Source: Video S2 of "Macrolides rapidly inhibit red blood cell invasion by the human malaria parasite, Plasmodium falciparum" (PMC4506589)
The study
The authors test whether azithromycin and related macrolide antibiotics act on the blood-stage merozoites of malaria parasites, using purified-merozoite assays, growth assays and live filming. Azithromycin is already known to block protein synthesis in the parasite's apicoplast.

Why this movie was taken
It is the drug-treated film, to be compared with an untreated one. Late-stage Plasmodium falciparum schizonts (probably the D10-PfPHG line, the study's default) in human red blood cells were settled as a monolayer in a dish with 134 µM azithromycin (in ethanol), the higher of two doses filmed, and kept at 37 °C. Selected schizonts were watched until they ruptured and released merozoites. Single greyscale panel; it looks like transmitted light, with no fluorescent marker visible. The printed clock runs from 0.0 to 179.6 s; many frames are repeats. No scale is given. Any coloured arrows were added by the authors.

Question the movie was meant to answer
What do newly released merozoites and the red blood cells around them do in the presence of azithromycin?

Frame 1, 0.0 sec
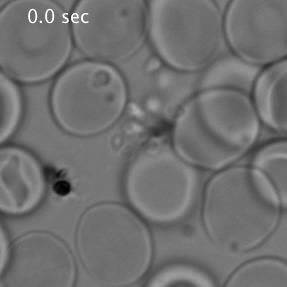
Human red blood cells infected with *Plasmodium falciparum* are the system here. After about two days of growth, a schizont ruptures and frees some 16 to 32 merozoites, each only 1 to 2 µm long and able to invade for just minutes. In untreated cultures, a merozoite attaches, the red cell often buckles around it, and the parasite reorients its apical end. Proteins from its micronemes (some, such as AMA1, already secreted around egress) and rhoptries then build a tight junction, and its actin-myosin motor drives it inside. In filmed D10 parasites, contact before entry averages 9 to 13 s and entry 10 to 11 s; the host commonly becomes a spiky echinocyte about half a minute later, then recovers (PMC4344246). Azithromycin's known block of apicoplast protein synthesis kills slowly, usually in the next cycle, so a drug effect within these three minutes would need a different, fast action on the merozoite. About half of untreated contacts fail too, so failure alone is not a drug effect.

Rupture appears to have just happened. Small refractile bodies, probably merozoites, are scattered in the gap between several red cells, next to a dark clump that is probably the residual body with its haemozoin. Some already touch or lie close to neighbouring membranes. Those red cells keep smooth outlines, with no clear indentation or spikes, so no host response is evident yet. One neighbour contains a ring-like body and a small dark spot, perhaps an earlier infection, though a single frame cannot show when they arose.

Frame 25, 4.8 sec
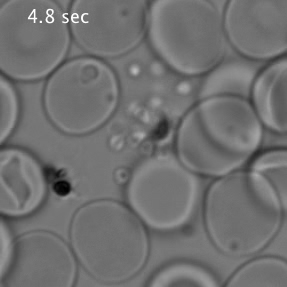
The schizont has already broken open, and its contents are spreading rather than invading. Over these five seconds the merozoites fan out from the haemozoin-laden residual body. Several drift into the gap farther from it, and one ends up beside the left flank of the red cell below. *P. falciparum* merozoites do not swim, so the burst's leftover flow and Brownian motion probably carry them. The three nearest red cells also edge away from the release site by a fraction of a micrometre to about one micrometre, consistent with outward fluid push or relaxation of crowding, though general drift could contribute. Dispersal under azithromycin shows that at least this release step is not blocked.

No red cell shows a clear inward buckle or spikes, so these contacts have not visibly progressed to invasion. One correction: the dark spot seemingly inside the ring-containing neighbour stayed put while that cell moved, so it probably lies on the dish or optics; the ring moved with the cell.

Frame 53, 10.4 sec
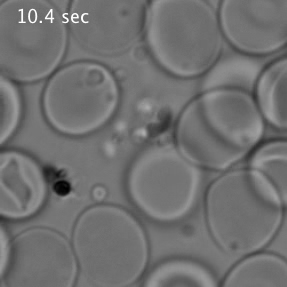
The freed merozoites are still being carried about, and none visibly commits to a host. The one beside the left flank of the lower red cell leaves it and travels roughly 2 to 3 µm, judging by red cell size, to the top edge of the next cell. That closeness was therefore a passing or weak encounter, not a tight junction. Others reach the rim of the ring-containing cell and the gap beneath the upper cells, while several linger by the haemozoin-laden residual body. Fewer are visible, but some change focus or fade from the focal plane, so the missing ones cannot be counted as invasions.

No red cell buckles at a contact. Failed adhesion is possible, but untreated merozoites also make brief contacts, so it is too early to blame azithromycin. The red cell below the release site has moved back toward it, which weakens my outward-push explanation and favours general drift or relaxation of crowding.

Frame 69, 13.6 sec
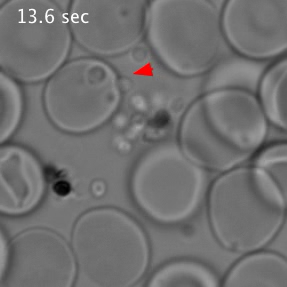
A merozoite is lingering at the surface of the ring-containing red cell and dents it slightly, without visibly getting in. This is the parasite the authors' arrow singles out. It sits beside the cell's upper flank, then slips roughly 1 µm along the membrane, most of it within the last 0.4 s. That mobility suggests loose, low-affinity contact, probably through surface proteins, because a tight junction should hold it in place. As it slips, the rim facing it flattens into a dent about 0.2 µm deep, several times the rim's usual ripple and only at the point of contact. This looks like the weak deformation that early contact can cause. Untreated merozoites that fail to invade mostly deform their hosts weakly or not at all, whereas most that succeed deform strongly (PMC4344246).

The merozoite at the top of the lower-left red cell separates as that cell shifts away, leaving a clear gap, so this contact did not hold either. Other merozoites stay clustered around the haemozoin clump as it turns, and one strays back toward it, which fits passive movement. Several come back into focus, supporting the view that the earlier apparent losses were not invasions. Weak contact is therefore possible under azithromycin, but its outcome is still open.

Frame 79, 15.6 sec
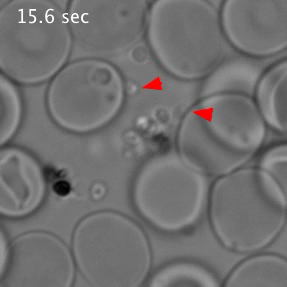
A merozoite dents its host briefly once more and then only loiters, while a second one appears at another cell. Beside the ring-containing cell, the first parasite's contact point is pushed in again at 14.4 s, by about 0.15 to 0.2 µm, and is smooth by 14.8 s. Two shallow dents within a second, both exactly at the contact, are better explained by weak, short-lived deformation than by focus. They do not deepen into buckling. The cell then drifts about 0.3 µm toward the parasite, which ends slightly farther from the membrane than before.

The second arrow marks another candidate, a faint round body close to the upper left rim of the overlapping red cells. It has been near there throughout these two seconds and shifts roughly with that cell, as a loosely tethered parasite would, although shared drift would look similar. The host membrane there is not indented.

The residual body moves about 2 µm to the edge of the lower red cell, and several merozoites still cluster with it, possibly because they are sticking to it or to each other. Clustered merozoites have less chance of meeting a host.

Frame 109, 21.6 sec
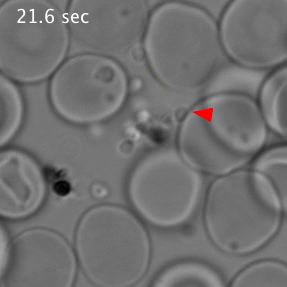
Two merozoites are now held at red cell surfaces, but neither is getting in. The first stays beside the ring-containing cell for the full six seconds, wobbling a few tenths of a micrometre along the rim while keeping nearly the same distance as the cell drifts. That argues against my impression that it was moving away. Weak tethering through surface proteins would explain this, although shared drift could contribute.

The second merozoite comes into better focus as a round body against the rim of the overlapping cells and keeps its place there, which strengthens the case for attachment. Neither host membrane indents or wraps around its parasite. Buckling is usually linked to strong apical contact, so these parasites may not have reached that step, but some untreated invasions begin with little deformation.

Other merozoites still cluster around the residual body, so they are not yet engaging hosts. Azithromycin has not prevented apparent contact; a later block remains possible but unproven.

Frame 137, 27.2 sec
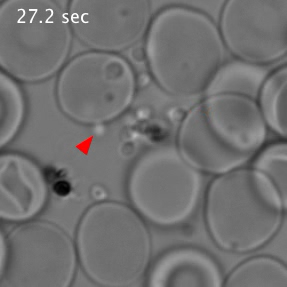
A third merozoite is now loosely engaged with a red cell, again without visible entry. The newly arrowed parasite lies at the lower edge of the ring-containing cell, having been close by throughout, and sharpens as it comes into focus. That cell drifts nearly 1 µm while this parasite moves only about half as far, so it slides along the membrane rather than holding one point, which suggests weak contact and not a tight junction.

The first merozoite fades from focus, then reappears on the same right flank, displaced about as far as the cell. If it is the same parasite, this supports tethering, though local flow could carry both.

The second keeps its place at the overlapping cells' rim for another five to six seconds, and another merozoite settles beside it. No host membrane buckles around any of them. Contact thus continues under azithromycin, while progression to invasion remains unseen. Several merozoites also stay by the residual body.

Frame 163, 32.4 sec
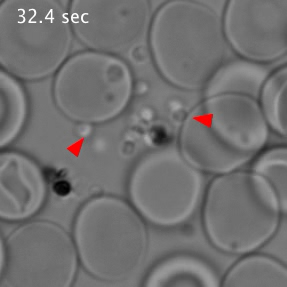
A merozoite contact at the ring-containing cell's lower edge changes hands or slips, again without entry. A second, out-of-focus body, probably a merozoite lying above or below this cell, moves to the edge and overlaps the arrowed parasite for about a second. Two then separate: one sits at the membrane, over 1 µm from the original contact, while the other drifts a few micrometres clear. They overlap too closely to tell which is which, so either the first parasite let go or the newcomer passed by. Both readings fit reversible adhesion, not a tight junction.

The merozoites at the overlapping cells' rim and on the ring-containing cell's right flank remain close to their hosts, through focus changes, without buckling the membrane. One above the lower-left cell fades within about a second as that cell moves toward it; normal entry typically takes 10 seconds or more, so it was probably lost from focus rather than internalized. Attachment-like contact thus persists under azithromycin.

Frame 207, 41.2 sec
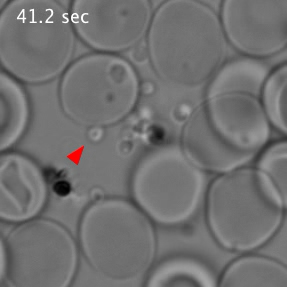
Two merozoites stay associated with the ring-containing red cell without entering it. That cell drifts about 0.6 µm. The parasite on its right flank shifts by the same amount and direction despite fading and returning, while the residual-body cluster barely moves. This weakens shared flow and strengthens the case for tethering. The arrowed parasite follows too, but slides slightly farther along the lower membrane. It turns into a sharper, ring-like body while the adjacent rim blurs, so focus or rotation could explain its new look; apical reorientation cannot be inferred. In contrast, the separated merozoite travels almost 3 µm in about three seconds before vanishing from view, as an unattached cell would.

At the overlapping cells, the two neighbouring parasites come to overlap near the rim, still outside. A body reappears above the lower-left cell, supporting my view that the earlier disappearance was focus loss, not entry. No host buckles, so contact lasts tens of seconds under azithromycin without visible progress toward invasion.

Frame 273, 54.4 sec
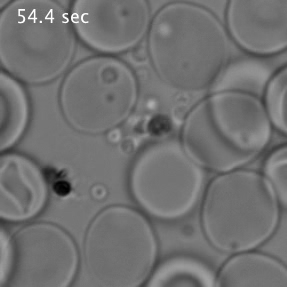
Two merozoites remain with the ring-containing red cell and now seem to be carried around as it turns, still without entering. The intracellular ring shifts about 20° around the cell's centre. The lower-edge parasite and the faint one on the right flank move by similar angles in the same direction. Probably both are held by surface adhesion, and some of what I earlier called sliding was host rotation. The steps do not coincide exactly, so some slip, or movement of the ring itself, is possible.

Other contacts are weaker. The merozoite above the lower-left cell stays behind as that cell retreats, leaving a gap, and an out-of-focus body crosses over or under the upper red cell by about 3 µm in four seconds, too mobile to be tightly attached. The pair at the overlapping cells' rim separates but stays outside. No host buckles, so azithromycin-exposed merozoites can apparently hold on for tens of seconds without visibly reaching strong apical engagement.

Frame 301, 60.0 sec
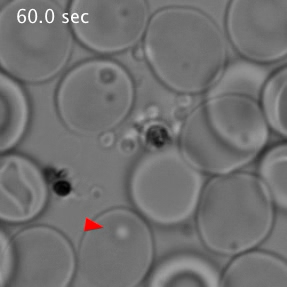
A fourth merozoite is now associated with a red cell, this time apparently over or under it rather than at its rim. A blurred body gradually comes into view within the outline of the cell below the stray merozoite and stays there for at least three seconds, shifting by about half a micrometre. It is probably settling onto the membrane face. Being inside the outline is not proof of invasion: the host stays smooth, and no parasite was seen crossing its edge.

The body over or under the upper red cell moves roughly 2 µm relative to that cell in three seconds, then lingers at its margin, so its contact is loose. The lower-edge merozoite broadly follows the ring-containing cell with some slip, and the pair at the overlapping cells stays outside. Several others remain around the haemozoin-laden residual body as it shifts and turns. Merozoites therefore keep meeting host cells under azithromycin, with no buckling or visible entry.

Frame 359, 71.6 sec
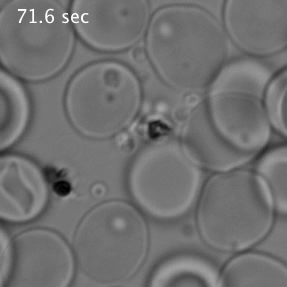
Two merozoites turn with the ring-containing red cell, strengthening the case that they are tethered to it, yet neither gets in. The cell drifts a little under 1 µm and rocks one way, then back by roughly 10 to 15° between 65.6 and 68.0 s. The intracellular ring, the lower-edge parasite and the right-flank parasite turn similarly together, which makes simple sliding less likely. The rotation brings the lower parasite against another beside the residual body. At 68.0 s the right-flank parasite sharpens into a distinct body still outside a smooth rim.

The fourth merozoite stays within its host's outline for over 11 seconds and follows its drift within a few tenths of a micrometre, probably adhering to the membrane face. By contrast, the blurred body over or under the upper red cell wanders 1 to 2 µm within seconds, as a barely attached parasite would. The pair at the overlapping cells remains outside. Adhesion thus outlasts host movement under azithromycin, but no deformation or entry follows.

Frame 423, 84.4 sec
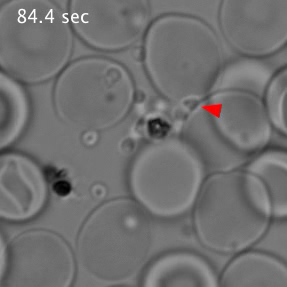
A merozoite now coincides with a clear buckle in a host, the first in the film, yet it does not enter. For most of the interval the upper member of the pair at the overlapping cells lies out of focus between their rim and the upper red cell. At 83.6 s it meets the upper cell's lower edge. By 84.0 s that cell has jerked about 1.7 µm toward it, some ten times its usual movement in that time, and its membrane is notched about 0.5 µm deep at the parasite. Neighbouring cells move 0.2 µm or less, so general flow is unlikely. Either the parasite drew the membrane around itself, or the cell dropped onto it and pinned it against the other rim. By 84.4 s the notch is no longer visible and the newly arrowed parasite is elongated against the overlapping cells' rim, through reorientation or squeezing. The lurch also brings the upper cell's left flank against another merozoite.

The ring-containing red cell turns and carries two merozoites with it, good evidence that they are tethered. As the cell drifts about 1 µm, its intracellular ring rotates by roughly 25°, and the right-flank and lower-edge parasites swing about 30° or slightly more the same way. The lower one leaves its companion behind by the residual body. Neither enters.

The blurred body leaves the upper cell and probably reappears over its neighbour, so that attachment was reversible.

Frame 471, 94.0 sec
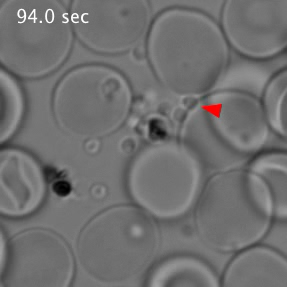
The merozoite involved in the buckle stays outside and goes no further. The upper red cell draws back by about 0.7 µm, while this parasite and its neighbour keep their places at the overlapping cells' rim within a few tenths of a micrometre. The arrowed one changes from elongated to rounder, so compression or overlap between the two cells may explain its earlier shape better than lasting apical engagement. The upper cell's edge is smooth again and the membrane beneath the pair shows no fresh notch. A brief deformation that subsides without entry is known as one way untreated contacts also fail, so it cannot by itself be blamed on the drug.

The upper cell also leaves the merozoite on its left flank behind, so that contact did not hold. The ring-containing cell moves nearly 1 µm, and the lower-edge parasite travels with it. However, the right-flank parasite lags, and neither follows the ring's slight rotation; their attachments seem looser here than in the previous interval. The fourth merozoite broadly follows its host, with about half a micrometre of slip. About 90 seconds in, adhesion continues under azithromycin, with one momentary buckle and no entry.

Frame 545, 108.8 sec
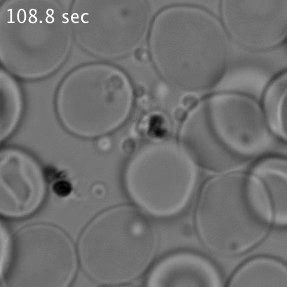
The two merozoites on the ring-containing red cell follow it only in part as it rocks. Until about 101 s the intracellular ring swings roughly 15° one way while the parasites barely move around the rim. It then swings back by a similar angle, and this time both parasites turn about 10° with it, so the ring ends near where it began and the lower-edge parasite has shifted about 0.7 µm along the rim. This fits weak surface bonds that give a little but hold. The ring may also be moving inside its host, which would explain why it sometimes turns alone.

At the overlapping cells, the upper red cell withdraws a little farther, leaving two rounded merozoites side by side on the outside of a smooth membrane. The arrowed one barely moves in 15 seconds. The buckle has not recurred, so the earlier contact did not lead to sustained engagement.

The fourth merozoite stays within its host's outline, while a blurred body near the residual body drifts about 1 µm, apparently unattached. Under azithromycin, contact continues and visible entry does not follow.

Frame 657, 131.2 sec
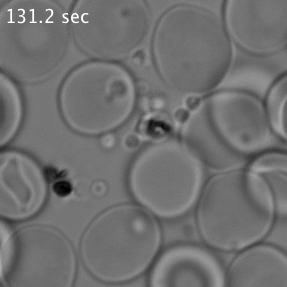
The adhering merozoites remain at or near their hosts for another 22 seconds, with no visible progress to invasion. The ring-containing red cell wanders by up to about 0.7 µm and ends about 0.4 µm away, and the lower-edge parasite ends displaced by a similar amount. The right-flank parasite comes and goes from focus and is too faint at the end to place closely. Neither follows its intracellular ring, which shifts roughly 15 to 20° around the cell and looks more compact. The ring may be moving or changing shape inside its host, so it is an imperfect marker of host rotation.

The pair at the overlapping cells stays round and outside a smooth rim, and the fourth merozoite keeps within its host's outline with a few tenths of a micrometre of slip. The residual body turns, with merozoites still nearby. Red cell outlines shift and sharpen, but none buckles in this interval or becomes spiky. More than two minutes after apparent release, lasting contact without entry fits a block after initial adhesion, although comparison with untreated ruptures is needed to tie this to the drug.

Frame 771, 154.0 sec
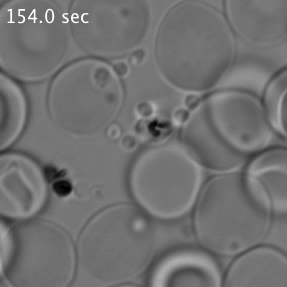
The ring-containing red cell turns again and carries both attached merozoites with it, in one of the clearest shows of tethering in the film. Most of the turn falls between 138.8 and 150.4 s. Over that time the intracellular ring and the right-flank and lower-edge parasites all swing about 25 to 30° the same way, while the cell drifts about 1 µm. This restores the ring as a fair marker of host rotation, which I had doubted last time. Independent sliding would be unlikely to match so well, so multiple weak surface bonds probably hold each parasite.

The right-flank merozoite sharpens into a round body still outside the rim, and no clear buckle forms beneath it. The pair at the overlapping cells barely moves and also stays outside, while other merozoites remain beside the residual body. The fourth keeps within its host's outline but does not fully follow the host's small drift, leaving its attachment less certain. Adhesion lasting past two and a half minutes without entry still fits a block after initial contact.

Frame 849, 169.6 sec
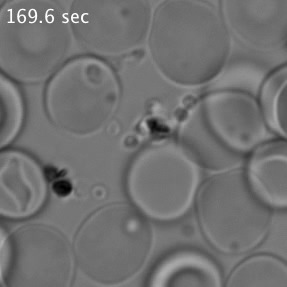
The merozoites still do not advance from adhesion to invasion, nearly three minutes after apparent release. The ring-containing red cell rocks, and its two merozoites rock with it: all three landmarks turn about 10° one way by 160 s, then about 12 to 14° back by 164.4 s, as tethered parasites would. The ring then turns some 10° further by 169.6 s while the lower-edge parasite follows only about 4°, so either its hold slips or the ring moves within its host. The right-flank parasite stays outside until at least 164.4 s, then fades within about three seconds. Invasion is an unlikely explanation: no buckle or half-entered parasite appears, and the lower-edge parasite and a nearby body beyond the cell also dim as the cell's rim changes, which points to focus.

The pair at the overlapping cells stays round and outside a smooth rim. That host moves about 0.3 µm toward them, yet the lower parasite barely shifts, so some slack or sliding remains in its contact. The fourth merozoite stays within its host's outline. No cell becomes spiky, so surface binding appears to persist without a rhoptry-driven host response.

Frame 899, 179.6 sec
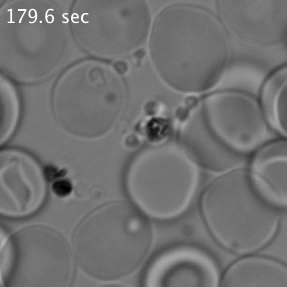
The right-flank merozoite comes back into view, still outside the ring-containing red cell, which supports focus loss rather than invasion as the reason it faded. It sharpens from about 172.8 s into a round body at the upper right rim and stays there to the end, over a smooth membrane. The lower-edge parasite fades after 174.4 s, so its final state is unclear, but no half-entered stage precedes this.

At the overlapping cells, the upper red cell moves about 0.6 µm toward the attached pair and reaches the upper parasite. Both hold within a few tenths of a micrometre. This time the approach leaves no notch in either host, unlike at 84.0 s.

Three minutes after apparent release, no tracked red cell shows visible entry or spikes, and host deformation has been limited to two shallow dents and one sub-second buckle. The buckled cell is still smooth more than 90 s later. Untreated parasites, and even those with a blocked actin motor, commonly turn a fully engaged host spiky within that time (PMC4344246), so the probable stall lies after weak attachment and before rhoptry discharge. That is too quick for delayed apicoplast death, but other rapid mechanisms, solvent effects and ordinary failed invasion need control films to separate.

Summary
Blood-stage *P. falciparum* merozoites must quickly turn a chance red cell contact into apical engagement, a tight junction and motor-driven entry. Here the schizont has already ruptured at 0.0 s. Merozoites spread passively from the haemozoin-laden residual body over about 10 s, and some meet neighbouring red cells. The first lasting contact, on the ring-containing cell, makes two shallow dents of about 0.2 µm at 13.6 and 14.4 s. From then on several merozoites linger at host surfaces. Two follow the ring-containing cell as it drifts and turns, most clearly at 71.6–84.4, 138.8–150.4 and 154–164.4 s, so weak surface bonds probably tether them. A pair stays outside the rim of the overlapping cells to the end, and another probably rests on a host's membrane face from about 57 s. The one clear buckle comes at 83.6–84.0 s: the upper red cell jerks about 1.7 µm toward one of the pair and is notched about 0.5 µm deep, then recovers. No cell becomes spiky, and no entry is seen by 179.6 s. Parasites fade and return with focus, so disappearance is not evidence of invasion. The process probably stalls between initial attachment and the rhoptry release that normally disturbs the host.

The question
With azithromycin present, newly released merozoites disperse and make brief or lasting red cell contacts, a few of which deform the host for less than a second, but none visibly invades. The movie answers the descriptive question fairly clearly for one rupture: 21.6, 54.4 and 108.8 s show contact without indentation, and at 179.6 s the pair and the right-flank parasite are still outside. The untreated film shows what is missing: a merozoite touching a cell by about 20 s lies inside it by about 36 s, and that cell is spiky by about 65 s. Yet in the same film other merozoites stay outside, and one deeply buckles a cell without entering, so the failures seen here are not unique to the drug. Untreated D10 parasites average 1.7 invasions per rupture (PMC4344246); if invasions were random, about one rupture in five or six would show none by chance. The causal question is therefore answered only partly. Failure within three minutes is too fast for delayed apicoplast death, and later work reports apicoplast-independent inhibition of invasion at micromolar azithromycin (PMC7526119). Solvent-only films and many ruptures are needed. The lower-edge parasite's final state is unknown.

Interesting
1. One merozoite coincides with a sub-second buckle at 84.0 s, but its host neither admits it nor turns spiky in the next 95 s. Neighbouring cells barely moved, so the event was local; whether the parasite pulled or was squeezed is uncertain. Parasites with a blocked actin motor still turn hosts spiky, whereas heparin-treated ones hold contact, rarely deform hosts and do not (PMC4344246). This rupture looks more like the second group, suggesting a stop before rhoptry release; that is a guess. Calcium imaging and rhoptry staining would test it.

2. Tethered merozoites turn with their host. Over 72–164 s the two on the ring-containing cell swing in step, while a stray merozoite above the lower-left cell stays parked as cells come and go, so shared drift is a poor explanation. Tethering is likely. Optical tweezers on treated and untreated parasites could compare adhesion strength.

3. Several merozoites remain beside the residual body from 0.0 to 179.6 s. Incomplete separation or stickiness could reduce host encounters, but untreated ruptures may also leave some behind. Persistence is clear; a drug effect is uncertain. Counting retained merozoites across treated and solvent-only ruptures would test this.

4. The intracellular ring changes outline, from round early to angular at about 85–91 s and open at 179.6 s, and sometimes moves without the attached merozoites. It may be crawling, as living ring stages can. Between about 94 and 138 s a fixed dark spot lies against it and confuses its shape, and focus also changes, so confidence is low. Three-dimensional imaging of cytosolic GFP with a viability dye would separate these.

